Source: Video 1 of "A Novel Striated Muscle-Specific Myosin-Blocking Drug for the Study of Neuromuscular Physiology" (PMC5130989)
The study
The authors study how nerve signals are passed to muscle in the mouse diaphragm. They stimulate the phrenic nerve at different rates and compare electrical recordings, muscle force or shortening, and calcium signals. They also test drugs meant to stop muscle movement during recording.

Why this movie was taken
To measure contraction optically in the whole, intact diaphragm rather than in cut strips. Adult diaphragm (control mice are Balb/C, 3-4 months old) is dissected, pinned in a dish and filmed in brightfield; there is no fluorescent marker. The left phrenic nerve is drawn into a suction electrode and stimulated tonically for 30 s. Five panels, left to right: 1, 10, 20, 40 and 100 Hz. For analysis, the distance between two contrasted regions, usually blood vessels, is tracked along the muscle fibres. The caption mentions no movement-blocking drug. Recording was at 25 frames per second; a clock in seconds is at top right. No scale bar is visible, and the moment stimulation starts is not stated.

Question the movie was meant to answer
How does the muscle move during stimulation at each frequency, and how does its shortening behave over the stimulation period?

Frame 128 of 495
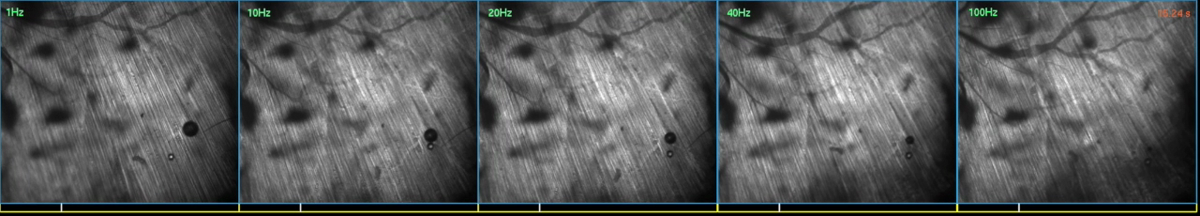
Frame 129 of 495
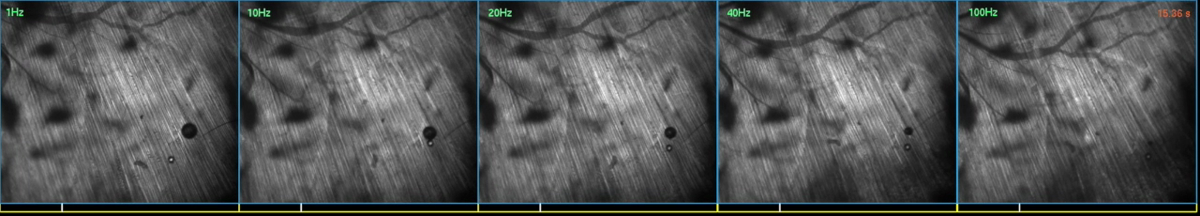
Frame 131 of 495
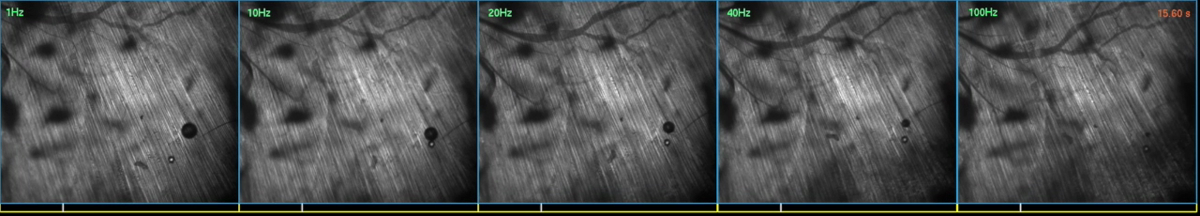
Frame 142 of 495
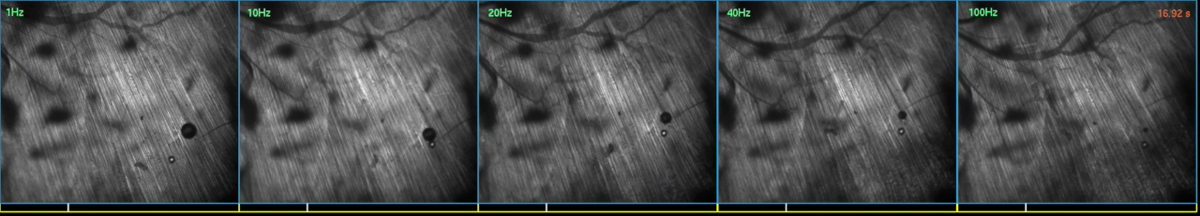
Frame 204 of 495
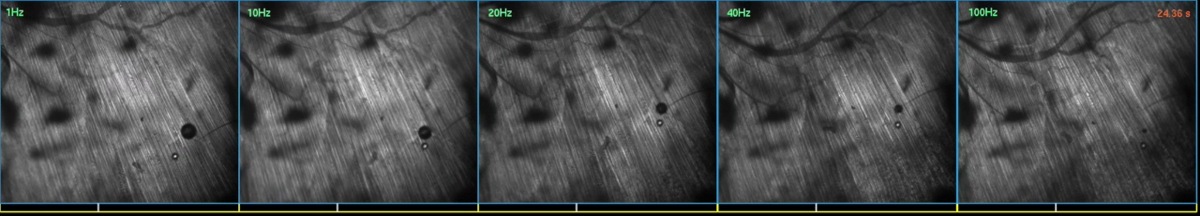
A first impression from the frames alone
100 Hz starts at least as strongly as 40 Hz but plateaus at much less shortening. In the notes' measurements, the 100 Hz fibres take the largest first step (about 11%) and match 40 Hz at about 19% by 15.60 s. They then level off near 23%, while 40 Hz climbs to about 32%. Healthy fast muscle should give at least as much force at 100 Hz as at 40 Hz, so the shortening-frequency relation appears to turn over within about 2 s, before any visible fade. Inference: some axons, endplates or fibres may drop out very early at 100 Hz, so that the flat plateau hides a balance between loss and the slow gain seen at 40 Hz. Alternatives are fatigue from earlier trials, a shorter starting length, or a differently placed field and landmarks.

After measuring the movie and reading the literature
Fastest nerve stimulation gives less muscle shortening
Driving the nerve at 100 pulses per second starts the diaphragm contracting about as fast as 40 per second but stops short of it, which the source paper already plots and quantifies, and part of the gap in this movie comes from the muscle starting the 100-per-second trial slightly shorter.

Two things speak against a strong reading and come first. The muscle began the 100 Hz trial 5-6% shorter than the 40 Hz trial between the best tissue landmarks. And the tests that would name a cause, randomised rates and direct muscle stimulation, cannot be run on this movie: it shows one preparation and one trial per rate.

The observation itself stands. Between the main vessel trunk and a small dark dot on the same fibres, 100 Hz reaches 18.6-18.8% shortening at 15.60 s against 19.2-21.0% at 40 Hz. It then levels off, peaking at 23.7-24.4%, while 40 Hz climbs to 31.3-33.1%. My first analysis denied the equal start because it used a bubble as the landmark. Those fibres give 14.3 against 8.0% at 15.60 s. The low plateau thus appears in 3 of 3 landmark pairs, the near-equal start in 1 of 3. Whether neighbouring fibres truly differ or the bubble slips is untested. Images are 0.12 s apart and 40 Hz moves one frame earlier, so initial speeds are only roughly comparable.

Starting length matters. Measured from the 40 Hz resting length, 100 Hz would reach about 28%, so about half of the percentage gap in these fibres is a shorter start. The two bubble pairs do not show a shorter start. A bubble that shrinks steadily from the 1 Hz to the 100 Hz panel suggests ascending trial order (inference), leaving room for carry-over, although 30-minute rests are given in the electrophysiology methods.

The source paper already reports both halves: a faster maximal rise at 100 Hz, a lower peak (239.3 against 335.8 um, n=4 from three mice) and a smaller total, plotted in Figure 5. It also reports a likely cause. In immobilised muscle, impulses at 100 Hz begin to fail within the first second and then fail about every other time, whereas 40 Hz is faithful until after 20 s. All three fibre classes show that early drop; complete failure comes only at 10 s or later. Early transmission loss is therefore supported by the paper, but dropout of whole axons or fibres within two seconds is not.

A small puzzle remains. About 50 impulses per second still exceeds 40, and peak calcium was equal at the two rates. Weaker impulses, a limit after calcium release, a shorter start or an insensitive dye could each account for it. This is a published result with a modest open question, not a discovery.

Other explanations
1. Shorter starting length at 100 Hz: shown for trunk-dot, where it accounts for about half of the percentage gap; not seen with root-bubble or knot-bubble. 20% as main cause, likely contributor.
2. Fatigue or incomplete recovery from earlier trials: 20%. For: steady bubble shrinkage implies ascending order (inference). Against: 30-min rests between trains above 10 Hz, stated in the electrophysiology methods.
3. Pure tracking artefact for the plateau gap: under 5%; 3 of 3 pairs and the paper's own tracking agree. Landmark choice does decide the size of the start.
4. A limit after calcium release, or weaker impulses: not separable here.

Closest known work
Nearest: PMC5130989 (opened; the source): same preparation and result with numbers. Nothing is left as new except the starting-length difference and the fibre-group difference in this one movie.
PMC4516896 (passages opened): mouse diaphragm strips, 100 Hz nerve vs direct stimulation, shuffled order; intratetanic fatigue only with nerve stimulation. Isometric, short trains.
PMC9124252 (passages opened): nerve vs direct shortening in tibialis anterior at 120 Hz.
PMC11616575 (passages opened): rat diaphragm transmission failure at 30 Hz; no 40 vs 100 Hz comparison.
PMC7360560: search listing only, not opened.

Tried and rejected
My own earlier verdict that the equal start was not confirmed, and that a shorter starting length was unlikely: both withdrawn after the trunk-dot test. Template tracking in a check lost the bubble at 40 Hz onset. Branch and trunk tracks in a check, 20 and 40 Hz trunk tracks in a check, and 20 Hz point 1 in a check were rejected after overlay. Late knot-bubble values at 100 Hz are unreliable. Searches 17-19, 23, 24 and 34 found no nearer open paper.

